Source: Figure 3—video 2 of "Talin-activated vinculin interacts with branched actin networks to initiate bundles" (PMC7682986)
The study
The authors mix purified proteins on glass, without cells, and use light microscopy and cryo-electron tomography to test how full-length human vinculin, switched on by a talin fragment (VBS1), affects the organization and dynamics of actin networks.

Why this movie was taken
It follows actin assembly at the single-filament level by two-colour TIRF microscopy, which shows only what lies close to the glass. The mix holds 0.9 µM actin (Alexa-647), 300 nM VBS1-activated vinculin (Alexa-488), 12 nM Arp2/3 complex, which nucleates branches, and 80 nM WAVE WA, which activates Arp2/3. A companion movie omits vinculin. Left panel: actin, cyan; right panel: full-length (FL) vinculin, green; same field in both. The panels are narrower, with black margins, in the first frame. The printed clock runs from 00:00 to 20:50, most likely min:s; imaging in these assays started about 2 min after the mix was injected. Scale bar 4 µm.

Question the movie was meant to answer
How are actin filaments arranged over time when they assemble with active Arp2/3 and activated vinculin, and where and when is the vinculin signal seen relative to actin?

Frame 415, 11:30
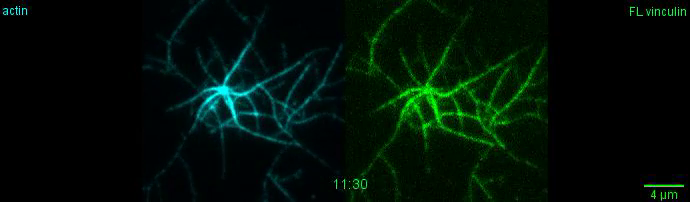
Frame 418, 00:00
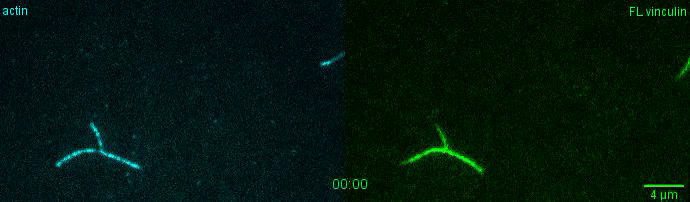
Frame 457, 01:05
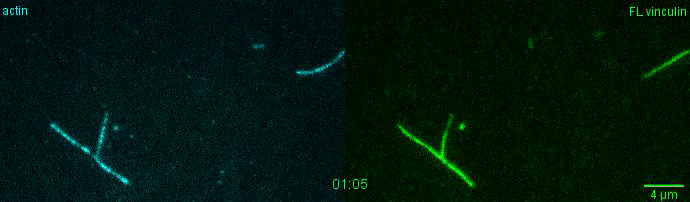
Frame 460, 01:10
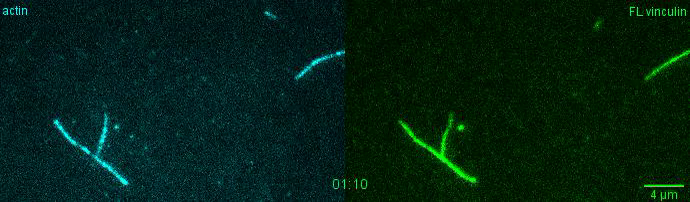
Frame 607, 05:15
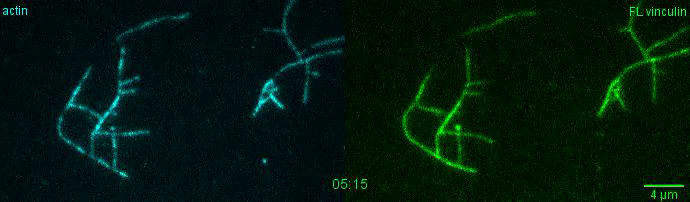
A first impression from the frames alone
New branches arise mainly on younger, vinculin-poorer actin, while the old vinculin-rich half stays bare. Seen: up to about 06:30 the 4 µm pointed-end half, strongly coated with vinculin, gives no clear daughter of its own. The daughter branches by 02:30, the mother near its growing tip by 03:10, and a pair of side branches forms a few µm behind the daughter's tip by 05:05. In the first field two of the first three daughters also form near the stem's growing end, but one forms near the side arm's base, so the rule is not absolute. Established: Arp2/3 branches form or persist better on ATP/ADP-Pi actin, and vinculin has been reported to interact with Arp2/3. Inference: vinculin-coated sides may also be protected from branching. Age and vinculin density are confounded here.

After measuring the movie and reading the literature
Bare old actin half: chance fits, shielding unproven
One actin filament's old, vinculin-coated half stayed free of branches for about five minutes, but only one or two branches were expected there, 6 of 12 dated branches elsewhere arose on actin over two minutes old, and whether age or vinculin matters cannot be told from these movies.

The missing tests come first. Separating vinculin from age needs old actin with and without vinculin; the only scorable control is one tree with 6–7 births, giving about 20% power. The cause therefore stays untested.

What is seen is one bare half in one tree. The lower-right arm of the mother keeps about 4 µm while the other arm and the daughter elongate, so it is the pointed-end side, made before the clip. The zooms show no stub on it until a granddaughter lands and zippers along it at about 05:15–05:35. The claimed window to 06:30 therefore shrinks to about 05:20.

The vinculin contrast is also narrower than stated. The last 2 µm of the mother's growing end are vinculin-poor, but the older part of the growing side is as rich as the pointed half.

Chance can account for the bare half: its share of filament length and time predicts 1.2–1.6 births, and none would be seen 17–26% of the time. Against this, the equally old stretch on the growing side was bare too; together the chance is 1–3%, though that grouping was made after looking.

A tendency toward the growing end may be real. Of 15 clear births in the vinculin movie, 12 lie in the distal half of their parent (KS p=0.013); with three doubtful ones it is 13 of 18 (p=0.12). The mean age rank of 12 dated births is 0.34, just short of significance. Yet 6 of those 12 arose on actin over 2 min old, against 7.6 expected, including one on the vinculin-rich bundle and two of the first three in field 1. Branching is thus not confined to young actin.

Evidence on shielding is mixed. At 10 birth sites the vinculin/actin ratio ranked low (0.34), raw vinculin did not (0.45). The no-vinculin tree grew one branch at its old pointed end, a single event, and birth positions did not differ between conditions (p=0.10–0.44).

The source paper shows this very tree in Figure 3A, states that branches start on vinculin-decorated filaments and bundles, and plots equal branch density with and without vinculin. That average does not exclude a local shift. In a second paper the vinculin linker did not alter Arp2/3 nucleation in vitro. I opened no paper that shows a preference for young actin.

Conclusion: the bare half is confirmed once, the strict rule fails, a mild distal bias is possible, and a role for vinculin cannot be told from these movies.

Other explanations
(a) Age/nucleotide preference independent of vinculin, about 27%: 12/15 distal births and age rank 0.34 lean for it; 6 of 12 births on actin over 2 min old show it is not a strict rule; the control tree shows no bias (4/6 or 4/7 distal) but is too small. Recalled from older literature, not confirmed in any paper opened.
(b) Vinculin locally shields filament sides, about 7%: for, V/A rank 0.34 at 10 births and 1 pointed-end branch in the control; against, raw vinculin rank 0.45 and a side-arm birth at V/A 2.10 versus median 1.18, a birth on the bundle, and equal branch density with and without vinculin in Fig 3B. Fig 3B is an average and cannot exclude a local shift. Age and vinculin are confounded.
(c) Hidden, flat or out-of-focus branches, about 1% before 05:20: signal there is as strong as elsewhere and zooms are clean. After 05:20 bundling does hide the half.
(d) Display rescaling (jump at frames 459–463) alters brightness, not birth positions.

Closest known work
Nearest, opened: PMC7682986 (the source): same tree, average branch density unchanged by vinculin; it gives no position or age map, so only the position data here are additional, and they are inconclusive. PMC11568829 (opened): vinculin–Arp2/3 interaction inhibits actin assembly in cells, but the vinculin linker does not change Arp2/3 nucleation in vitro; no branch positions. PMC3762362 (opened): single-molecule branch births on filament sides, no vinculin; passages read do not report an age preference. PMC10918085 (opened): stability of fresh versus aged branches, i.e. loss rather than birth. PMC4506460 (opened): ATP/ADP-Pi at barbed ends, ADP toward pointed ends; no branch positions found. PMC9252579 and PMC2654150 (opened): no direct test found. PMC7522023 (abstract only): myosin 1b lowers the probability of new branches. A paper directly showing preference for young actin was not found in the searches, so that remains a recalled lead.

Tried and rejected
My first comparison treated doubtful births unequally: it kept three in the vinculin set and dropped one from the control. Rerun both ways: the distal bias with vinculin strengthens (KS p=0.013), the difference from control stays non-significant. I also first called the youth preference 'already known'; no paper I opened shows it, so that label is withdrawn. More control births in video 1 were sought but crossings made later ones unsafe to score. Stubs at crossings and bundle splays were excluded by judgement. Debranching: no branch was seen to form on the half and leave in the frames viewed.

